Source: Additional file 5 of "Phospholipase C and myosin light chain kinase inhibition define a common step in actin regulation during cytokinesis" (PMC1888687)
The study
The authors add inhibitors to living, dividing spermatocytes of crane-flies and Drosophila to test whether phospholipase C (PLC), the enzyme that hydrolyses the membrane lipid PIP2, has a role in cytokinesis. They compare two structurally unrelated PLC inhibitors (U73122 and ET-18-OCH3), an alkylating agent and a myosin light chain kinase inhibitor.

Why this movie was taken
It is the crane-fly test of the second PLC inhibitor, ET-18-OCH3 (edelfosine). One dividing spermatocyte (Nephrotoma suturalis), held in a fibrin clot and perfused with Insect Ringer's buffer, is filmed by phase contrast with a 100x objective; there is no fluorescent marker. A single panel is shown. 35 µM ET-18-OCH3 is added at 13:32:00 on the printed clock (hr:min:s), during cleavage. The clock runs from 13:29:26 to 13:35:23, about 2 s per frame if evenly spaced. No scale bar is visible in the frames supplied.

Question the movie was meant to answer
Does adding ET-18-OCH3 during cleavage change the cleavage furrow or the shape of the cell, and if so, how and when?

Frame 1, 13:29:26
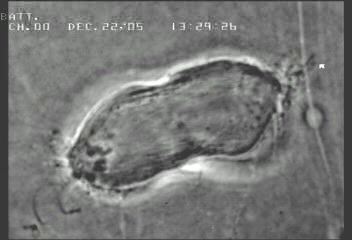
The crane-fly spermatocyte is in early cytokinesis: its equator has begun to pinch in, with shallow indentations on both flanks of an elongated cell, but the two future daughters still share a broad bridge of cytoplasm. Segregation looks largely complete, because phase-dense clumps, probably a chromosome set, sit at one pole; the opposite set is not clear in this focal plane. The dark strands running lengthwise under the flanks and past the furrow are probably mitochondria, which in these cells surround the spindle as a sheath and are divided between daughters.

In animal cells generally, spindle microtubules direct RhoA activation at the equatorial cortex, which assembles actin and myosin II into a contractile ring; myosin light chain phosphorylation powers it. The membrane lipid PIP2 helps anchor actin to the membrane, and PLC hydrolyses it to diacylglycerol and IP3, which releases Ca2+ and can activate myosin light chain kinase through calmodulin. ET-18-OCH3 will test whether a furrow already under way needs continuing PLC activity, although this lipid analogue can also disturb membranes directly.

The drug is still about two and a half minutes away, so this shape and the ingression that follows are the cell's own baseline.

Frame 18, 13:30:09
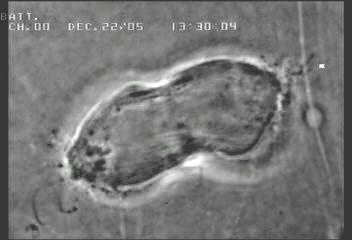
The contractile ring is tightening at a modest, steady pace, and the spermatocyte's equator narrows from both flanks. Each indentation deepens and the daughter cortex beside it bulges more roundly, yet the poles barely move and the phase-dense chromosome clumps stay put. Narrowing without clear elongation suggests force generated locally at the equator, probably by actomyosin, rather than the cell being pulled out lengthwise, with displaced cytoplasm filling out the daughters.

The furrow is also rearranging the probable mitochondrial sheath. On one flank, dark material gathers into a compact clump just beneath the membrane and is pushed inward; on the other, the strand thins at the furrow and remains thick on either side, as if being parted between daughters. Fine lengthwise striations beside the clump become clearer, perhaps bundled midzone microtubules or mitochondria, although a slight focus change could reveal them too.

All this precedes the drug, so it establishes that this furrow was actively ingressing beforehand.

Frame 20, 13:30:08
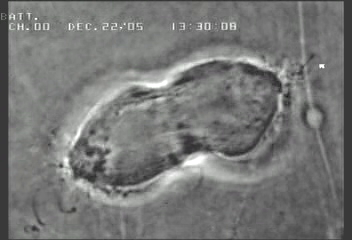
The spermatocyte shows no resolvable advance in cleavage here: both furrow indentations, the shared cytoplasmic bridge and the two poles hold essentially the same positions. The previous stamp was probably 13:30:04 misread as 13:30:09, since the sequence then runs forward through 13:30:06 to 13:30:08. Only about four seconds have therefore passed, too short for a modestly paced contractile ring to move the cortex measurably, so this is not evidence of a stall.

The dark clump under one furrow flank now looks more separate from its smaller neighbour, the polar chromosome clumps look denser, and the fine lengthwise striations have faded. Focus shifted briefly in between, so these probably reflect different depths of the same structures. That weakens my earlier suggestion that midzone bundles were becoming more prominent. ET-18-OCH3 is still nearly two minutes away, so this remains undrugged baseline.

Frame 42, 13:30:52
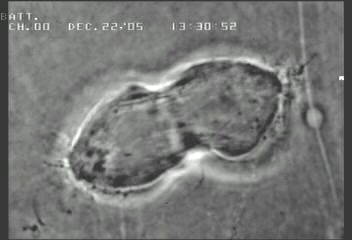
The spermatocyte resumes visible cleavage: both flanks of the equator move inward a little, and the daughter cortex beside one indentation sharpens into an angular shoulder. The poles stay essentially in place, again fitting local equatorial constriction. This supports reading the preceding few motionless seconds as too short to resolve movement, rather than as a pause.

The new feature is a phase-light band that builds over about half a minute across the shared cytoplasm, running roughly from one furrow flank to the other. The furrow encircles the cell, so the band is probably its groove deepening on the surface above or below the focal plane. A strip of equatorial cytoplasm cleared of organelles is the main alternative, and slow focus drift could exaggerate either. The large dark clump, probably mitochondria, remains against the band on one side.

With ET-18-OCH3 still just over a minute away, this is continued undrugged ingression.

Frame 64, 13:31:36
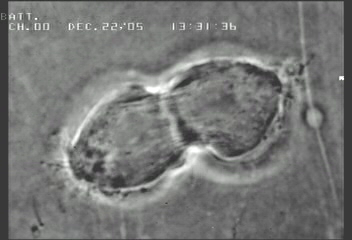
The contractile ring keeps closing, and the spermatocyte's waist narrows again. The flank beside the large dark clump advances more than the opposite one, where the indentation mainly becomes sharper. The poles and the visible chromosome clumps hold position, so constriction is still confined to the equator.

The phase-light band becomes narrower, crisper and continuous, now meeting both indentations. That favours a furrow groove crossing the surface above or below the focal plane over a loose zone cleared of organelles, though the last sharpening may be partly focus, since a small dark granule in one daughter fades as well. Fine dark filaments cross the band near both flanks, so lengthwise elements, probably mitochondria or microtubule bundles, still span the two daughters. The clump draws out into a wedge along the band, as if the deepening groove were pressing mitochondria to one side.

With ET-18-OCH3 24 seconds away, the furrow enters treatment still ingressing, with no sign of spontaneous failure.

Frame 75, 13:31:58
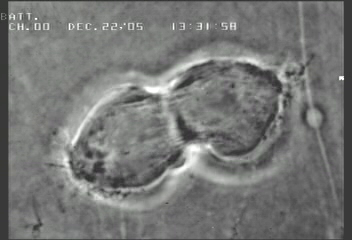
The spermatocyte makes only a small further advance in these 22 seconds, mostly at the flank beside the dark wedge. The furrow base there edges inward, while the opposite indentation barely moves.

The clearer change is in the daughter cortex next to that advancing flank, on the side that had sloped smoothly into the furrow. It gradually swells into a small rounded shoulder, so the furrow now has a distinct wall on both sides. The shoulder could be cytoplasm displaced by the contractile ring pushing out softer neighbouring cortex, or a small local bleb. Its gradual growth and its place beside the furrow fit displacement better, but do not exclude a bleb.

The groove-like band, the filaments crossing it and the mitochondrial wedge keep their arrangement, and the poles stay fixed. ET-18-OCH3 arrives in two seconds, so this bulging began without the drug and should not later be credited to it.

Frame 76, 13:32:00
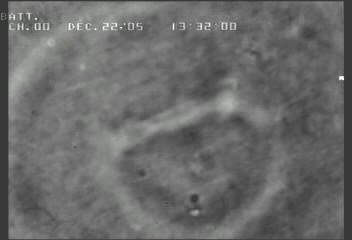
The spermatocyte's state cannot be read at this moment. In two seconds its poles, furrow flanks, mitochondrial wedge and chromosome clumps all give way to broad, blurred contours that I cannot match to either daughter. No cortex or contractile ring remodels that fast, so this is almost certainly a loss of focus, perhaps with some displacement, as the ET-18-OCH3 solution is perfused in. It is not a drug response, and the light band in the blur should not be taken for the furrow.

The drug's action has probably barely begun. It must first reach the cell through the fibrin clot and, as a lipid analogue, insert into the plasma membrane before it can affect PLC. Perfusion may also push on the cell mechanically. The fair test is therefore whether, once focus returns, the furrow is still where it was at 13:31:58, deeply indented on both flanks and slowly ingressing, and what it does from there.

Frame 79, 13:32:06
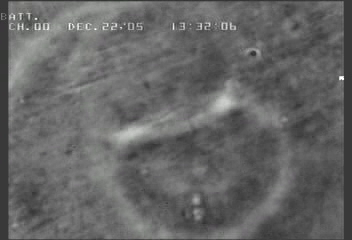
The spermatocyte still shows no readable response to ET-18-OCH3. What changes over these six seconds is mainly the optical section through it. Small granules in one daughter's region turn from dark to light, and the band's ends brighten abruptly together between about 13:32:02 and 13:32:04. That suits refocusing after perfusion better than movement of organelles or cortex.

The light band runs nearly parallel to the cell's long axis, and its bright ends fall where the two daughters' interiors lay, not at the furrow indentations. It is therefore not the equatorial groove. The rounded contour beside it is probably this cell far out of focus, so neither daughter's true outline can be followed.

Within a few seconds of arrival, the drug has probably barely partitioned into the plasma membrane. Nothing about ingression or regression can be judged until the flanks are sharp.

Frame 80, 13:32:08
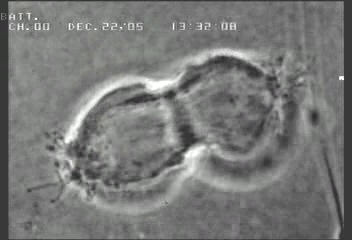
The spermatocyte comes back into view with its furrow intact: both flanks are still deeply indented, and the daughters share a bridge about three-fifths of their width. Eight seconds of perfusion has therefore caused no gross furrow collapse, rounding or lysis, as expected if ET-18-OCH3 is only starting to enter the membrane. Such a sudden return is refocusing, so a change of a few percent in furrow width cannot be judged here.

The dark wedge, probably mitochondria, still lies by one indentation beside the phase-light band, with a fainter dark strip reaching toward the other flank. Dark strands there still approach the furrow from both daughters, so organelle partitioning looks undisturbed.

The dark polar tufts project beyond the cell outline, so at least their outer parts are probably surface projections or adhering material rather than chromosomes. An untreated crane-fly spermatocyte in the same study carries similar tufts at both poles throughout cleavage, so they are not a drug effect.

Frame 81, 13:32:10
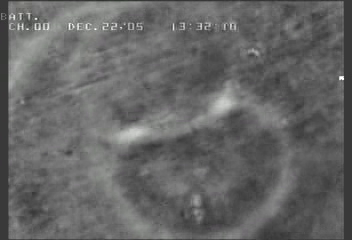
The spermatocyte is unreadable again, so nothing here can be credited to ET-18-OCH3. In two seconds both daughters, the furrow flanks and the mitochondrial wedge give way to one large rounded contour, bounded by a light band with bright ends, much like the view at 13:32:06. A cell cannot swap its two-lobed shape for this and back within seconds. The change is therefore almost certainly lost focus, probably with displacement during perfusion. The contour is probably this cell well out of focus, so it is not evidence of rounding or furrow regression.

A sharp view between two blurred ones fits pulses of solution pushing the preparation in and out of focus; other films in this study blur in similar bursts when solution is changed. The intact furrow at 13:32:08 therefore stands as evidence that cleavage survived the drug's arrival. Whether it keeps ingressing needs a spell of sustained focus.

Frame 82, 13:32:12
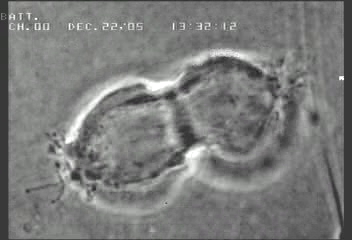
The spermatocyte still has a well-formed cleavage furrow 12 seconds into ET-18-OCH3. Both flanks are deeply indented, and the daughters share a bridge a little over half their width. The two-lobed shape returns in two seconds, so the large rounded contour was a focus effect, not cell rounding. This second sharp view agrees with the one at 13:32:08: the furrow survived the drug's arrival.

The dark wedge, probably mitochondria, still sits inside one indentation, and a dark strip runs from it beside the phase-light band toward the other. There, dark strands approach from both daughters with a small clump between them, so the mitochondrial sheath still appears to be parting at the furrow.

A contractile ring that needed ongoing PLC could fail only once the drug enters the membrane and downstream signals decay. The focal level differs from the one before perfusion, so ingression and regression cannot yet be distinguished.

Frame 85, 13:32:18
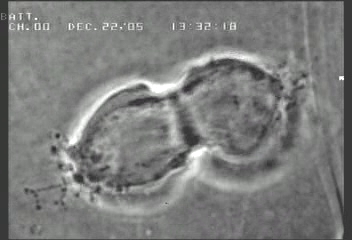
The spermatocyte holds its furrow through these six seconds, with no resolvable ingression or regression. Both indentations stay deep, the bridge keeps about the same width, and the mitochondrial wedge and the dark strands converging on the opposite flank stay in place. At the earlier modest pace, so short a time would show little movement anyway, so this cannot tell a stalled contractile ring from a working one. It does show that the furrow needs no immediate rescue 18 seconds after ET-18-OCH3 was added. The actomyosin already assembled there, and its membrane anchors, are probably still carrying load.

The daughter cortex opposite the wedge seems to gain a sharper shoulder, but that edge sharpens and softens between neighbouring moments along with the polar granules, so it reflects focus rather than a drug-induced bleb. Beaded strands now resolve well outside one pole, supporting my view that part of the dark polar material is external, not chromosomes.

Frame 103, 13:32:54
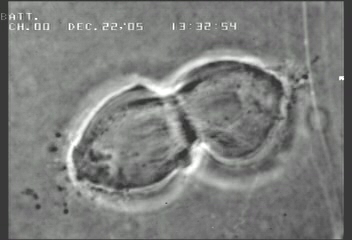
The spermatocyte's contractile ring is probably still closing 54 seconds into ET-18-OCH3. Both flanks creep inward: the one beside the dark wedge tightens into a notch, and the opposite indentation changes from a flat-bottomed trough to a V. The bridge narrows gradually by roughly a tenth over these 36 seconds, close to the pace before the drug. So the actomyosin already assembled can apparently still work, although the drug may not yet be acting fully.

Opposite the wedge, the shoulder of the daughter with visible chromosome clumps gradually becomes an angular corner, while its neighbour's steep shoulder smooths into a slope. This could reflect uneven cortical tension or an early effect on cortex or membrane.

The focal plane drifts too: external polar strands fade while mitochondrial strands and the filaments crossing the furrow sharpen. Some of the narrowing, the corner and the wedge's extension into a longer band may therefore be optical, so a slowed ring remains possible.

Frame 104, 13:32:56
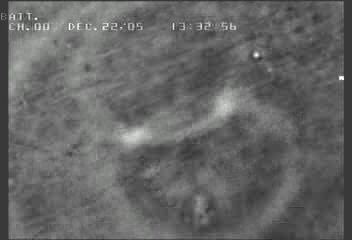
The spermatocyte cannot be read here, so this moment says nothing for or against an effect of ET-18-OCH3. Within two seconds the two daughters, the notched furrow and the mitochondrial wedge are replaced by a faint rounded contour edged by a light band with two bright ends. A contractile ring could not release, and the cortex could not round up, that quickly, and a lysing cell would probably leave collapsed remnants in place. Lost focus, perhaps with displacement, is by far the likelier cause.

Much the same view appeared at 13:32:06 and 13:32:10, and the furrowed cell returned intact afterwards. Solution changes in other films of this study bring similar repeated bursts of blur, so another pulse of perfusion is probable here, although refocusing could also produce it.

The last reliable state is therefore 13:32:54: furrow held, bridge apparently still narrowing, one daughter's shoulder newly angular. Whether that corner persists when focus returns will help separate real cortical change from optics.

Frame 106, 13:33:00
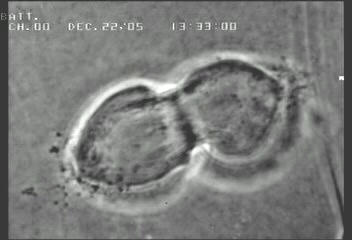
The spermatocyte still holds its furrow a minute after ET-18-OCH3 was added. Both flanks are clearly indented and the daughters share a bridge a little over half their width, so the contractile ring and its membrane attachments have not let go. Against the similarly refocused view at 13:32:12, the bridge is about a twentieth narrower, which fits slow closure continuing under the drug. Six seconds broken by blur cannot show whether it is closing now.

The shoulder opposite the dark wedge is still abrupt, but its angular corner is blunter than at 13:32:54, while its neighbour still slopes smoothly into the furrow. A corner that softens on refocusing was probably at least partly a matter of focal level, so it is weak evidence for cortical reshaping.

The wedge, probably mitochondria, now continues as a dark band almost to the opposite flank, where a lengthwise strand from one daughter meets it. Mitochondria may be crowding along the furrow plane, but shadow from the groove itself could contribute. Strands still reach into the furrow, so the probable mitochondrial sheath is not fully divided.

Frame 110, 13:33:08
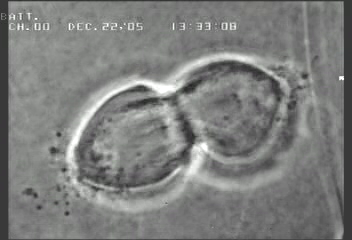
The spermatocyte still carries its furrow 68 seconds after ET-18-OCH3 was added, with no resolvable ingression or regression over these eight seconds. Both indentations and both poles keep their places and the bridge keeps its width within focus error, so the contractile ring is at least still bearing load; the interval is too short to show whether it is also still closing. The shoulder opposite the wedge sharpens again into an angular corner as the image settles after refocusing. It did the same after the previous refocus, so focal level accounts for much of that corner.

On the wedge side, the cortex of that same daughter changes from a shallow S-curve leading into the furrow to a fuller, convex edge. The change comes mostly within the first four seconds, just as the cell margin and the external granules sharpen, so it is probably a different optical section, although slight swelling beside the furrow is possible.

The dark band along the furrow looks thinner and paler after this refocus, weakening my suggestion that mitochondria were crowding there.

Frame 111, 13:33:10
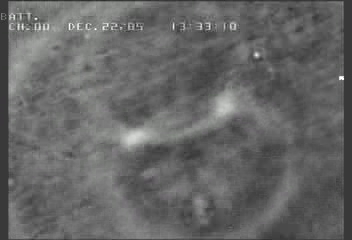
The spermatocyte cannot be assessed 70 seconds into ET-18-OCH3, so this moment says nothing about the drug's effect. Within two seconds both daughters, the mitochondrial wedge and the angular shoulder give way to a faint, larger rounded contour edged by a light band with two bright ends. Actomyosin relaxation, cortical rounding or furrow regression could not remodel a dividing cell that fast, and much the same view has come and gone before with the furrowed cell returning intact.

The band again lies along the cell's long axis, well away from the furrow plane, so it probably comes from this cell far out of focus. Repeated blurs of this kind also follow solution changes in other films of the study, so a further pulse of perfusion is the likeliest cause.

The last reliable state remains 13:33:08: a furrow holding its depth and a bridge a little over half the daughters' width. Whether the ring is still closing needs a longer comparison between sharp views.

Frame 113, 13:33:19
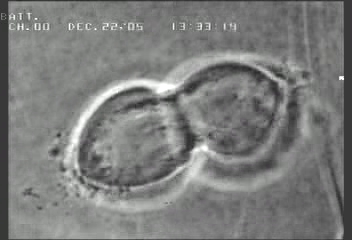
The spermatocyte still holds its furrow 74 seconds after ET-18-OCH3 was added. Both flanks remain deeply indented and the daughters still share a bridge a little over half their width, so the contractile ring and its membrane anchors keep bearing load. The bridge matches its width at 13:33:00, when focus had likewise just returned, so closure has probably slowed or stopped over these 14 seconds.

The daughter with visible chromosome clumps is becoming rounder beside the furrow. Opposite the wedge its shoulder is now a smooth dome, blunter even than at 13:33:00, and on the wedge side the S-curve seen then has become a fuller, convex edge. Because both views follow a refocus, this rounding is probably real and not only a different optical section. It could be a relaxing cortex, but no cause can be read here.

The dark band again spans nearly flank to flank, so its paleness at 13:33:08 was probably focus. Mitochondria crowding at the furrow plane remains possible, though groove shadow could contribute. A dark strand still passes through the furrow beneath the flank opposite the wedge, so the probable mitochondrial sheath is not fully divided.

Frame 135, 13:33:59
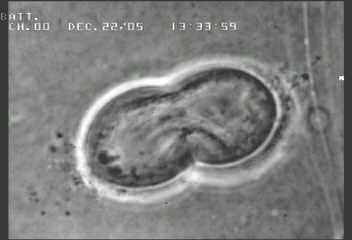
The spermatocyte's furrow now regresses: the contractile ring is losing its grip on the cortex about 87 seconds after ET-18-OCH3 was added. The poles start drawing in first, from about 13:33:20. The wedge-side flank lets go at about 13:33:27, and the opposite flank follows some ten seconds later. By 13:33:59 the bridge has widened from a little over half to about four-fifths of the daughters' width. That undoes, in half a minute, the closure gained in two and a half minutes before the drug. The rounded shoulder flattens away as the cell shortens by about a tenth. The slow, continuous change between sharp cell margins rules out the earlier kind of blur.

The dark knot at the wedge's tip, probably mitochondria, moves inward while the nearby membrane moves outward, although some dark material remains under the notch. That could mean actin-membrane anchorage has failed, as PLC inhibition might cause, but lost myosin force would look similar, and direct membrane disturbance remains possible.

Lengthwise strands now arch between the daughters, perhaps bowed as the poles approach. The furrow-plane band vanished with the groove, so groove shadow probably explains it better than my mitochondrial crowding.

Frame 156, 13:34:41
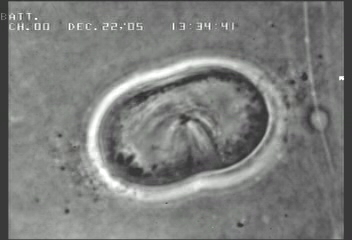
The spermatocyte nearly completes furrow regression and relaxes toward a single oval cell, two minutes and forty-one seconds after ET-18-OCH3 was added. The cortex opposite the former wedge loses its dip, while the wedge-side notch retreats steadily to a shallow dent. The poles draw in and the chromosome clumps move inward with one of them, so remaining cortical tension is probably rounding the cell once the ring no longer opposes it. The smooth, intact margin argues against gross lysis, though not against subtler membrane effects.

The dark knot from the old furrow tip keeps moving inward and reaches about the middle of the cell as the membrane on its side moves outward. Strands fan from it back toward that cortex. The knot has clearly parted from the retreating membrane, yet the fan means some link may remain. It may have been pulled or may have recoiled inward, or been carried by strands bowing as the cell shortens. It may be mitochondria or gathered midzone filaments; phase contrast cannot show whether it includes ring remnants, so failed membrane anchorage remains a guess. Long strands run unbroken past the old furrow, through the bridge the two daughters never closed.

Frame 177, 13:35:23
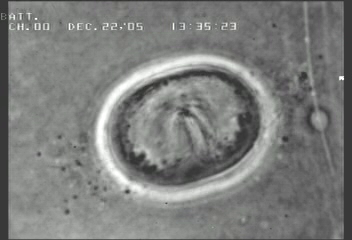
The spermatocyte has completed furrow regression: about three minutes and twenty seconds after ET-18-OCH3 was added it is a single smooth oval. The last dent, on the wedge side, fades gradually over roughly the first half minute, and both poles keep drawing in. Residual cortical tension is probably rounding the cell now that no equatorial ring opposes it.

Chromosome segregation has not visibly reversed. The visible clumps stay near their pole, and dark clumps resolving near the opposite pole are probably the other set, so the cell is heading toward holding both sets. The dark knot now sits near the centre, with its fan of strands still reaching toward the old wedge-side cortex. It has parted from the membrane, but whether the strands are a remaining link is unclear.

Undrugged ingression, a lag of about 90 seconds, then regression fits a continuing need for PLC. This movie alone cannot exclude direct membrane effects or tell lost anchorage from lost myosin force. Too much myosin activity is another possibility: in crane-fly spermatocytes the myosin enhancer calyculin A also makes the furrow stop and regress, visibly within 2-3 minutes (PMC1847834).

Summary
In animal cells generally, an actomyosin ring anchored to the membrane pinches dividing cells in two. PIP2, which is enriched at the furrow of Drosophila spermatocytes (PMC4006750), can support that anchorage, and PLC signalling through Ca2+ can promote myosin activity. This spermatocyte began with shallow equatorial indentations (13:29:26) and ingressed steadily without drug. By 13:31:58 its bridge had narrowed from about four-fifths to a little over half the daughters' width, with probable mitochondria gathered at one furrow tip. ET-18-OCH3 arrived at 13:32:00. Focus was lost in bursts, probably from perfusion, but the furrow was still deep at 13:32:12 and 13:33:08 and probably closed a little further at first. It held until about 13:33:27, then regressed: the bridge was back to about four-fifths by 13:33:59, only a shallow dent remained at 13:34:41, and the cell was a smooth oval at 13:35:23. The poles drew in as it rounded, probably under residual cortical tension. Dark clumps, probably the two chromosome sets, remained near opposite ends, so cytokinesis reversed without visible reversal of segregation.

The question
Yes, the cell changed after ET-18-OCH3: the furrow first held, regressed from about 90 seconds after addition, and was gone by about 200 seconds. The movie answers how and when the shape changed clearly for this cell. The frames at 13:29:26 and 13:31:58 show undrugged ingression, 13:32:12 and 13:33:08 the retained furrow, 13:33:59 and 13:34:41 regression, and 13:35:23 the final oval. It answers the cause only partly. The study's other films help: an untreated crane-fly cell completes its furrow, one perfused with the alkylating agent NEM stops ingressing but does not regress in four minutes, and furrows do regress in a U73122-treated crane-fly cell and an ET-18-OCH3-treated Drosophila cell. Flow alone is therefore an unlikely cause, though there is no vehicle control. Other targets remain possible, since edelfosine also acts on lipid rafts, ER and mitochondria in other cells (PMC8161315). A PLC requirement fits but is not proven.

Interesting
The furrow opened four to five times faster than it had closed: about 30 seconds undid some 150 seconds of ingression. Before that the bridge seemed to narrow for most of a minute under drug, then held steady from about 13:33:00. The ring may therefore stop closing shortly before it fails. I am sure of the fast opening, less sure of the pause, because focus changes shift the outline. In the U73122 crane-fly film the furrow kept narrowing for nearly four minutes before it widened, so a lag is not unique to this cell. Measuring furrow width in more cells, with vehicle perfusion and labelled myosin, would test it.

A dark knot moved from the furrow tip to the middle of the cell as the furrow membrane retreated the other way, with strands fanning back toward the cortex. Internal material may have recoiled after losing its link to the cortex, or been carried inward as lengthwise strands bowed. The movement is clear, but the knot's identity is a guess: mitochondria, midzone filaments or ring remnants. Labelling actin, myosin, septin or anillin, tubulin and mitochondria would distinguish them.

The poles withdrew during rounding, leaving granules outside roughly where they had been. The untreated crane-fly film keeps tufts of dark projections on both poles throughout cleavage, so these may be polar projections that detached, perhaps because membrane or cortex there was altered. Confidence is low, since some could be debris. Labelling membrane and actin during regression, and inducing regression with a myosin inhibitor, would test this.

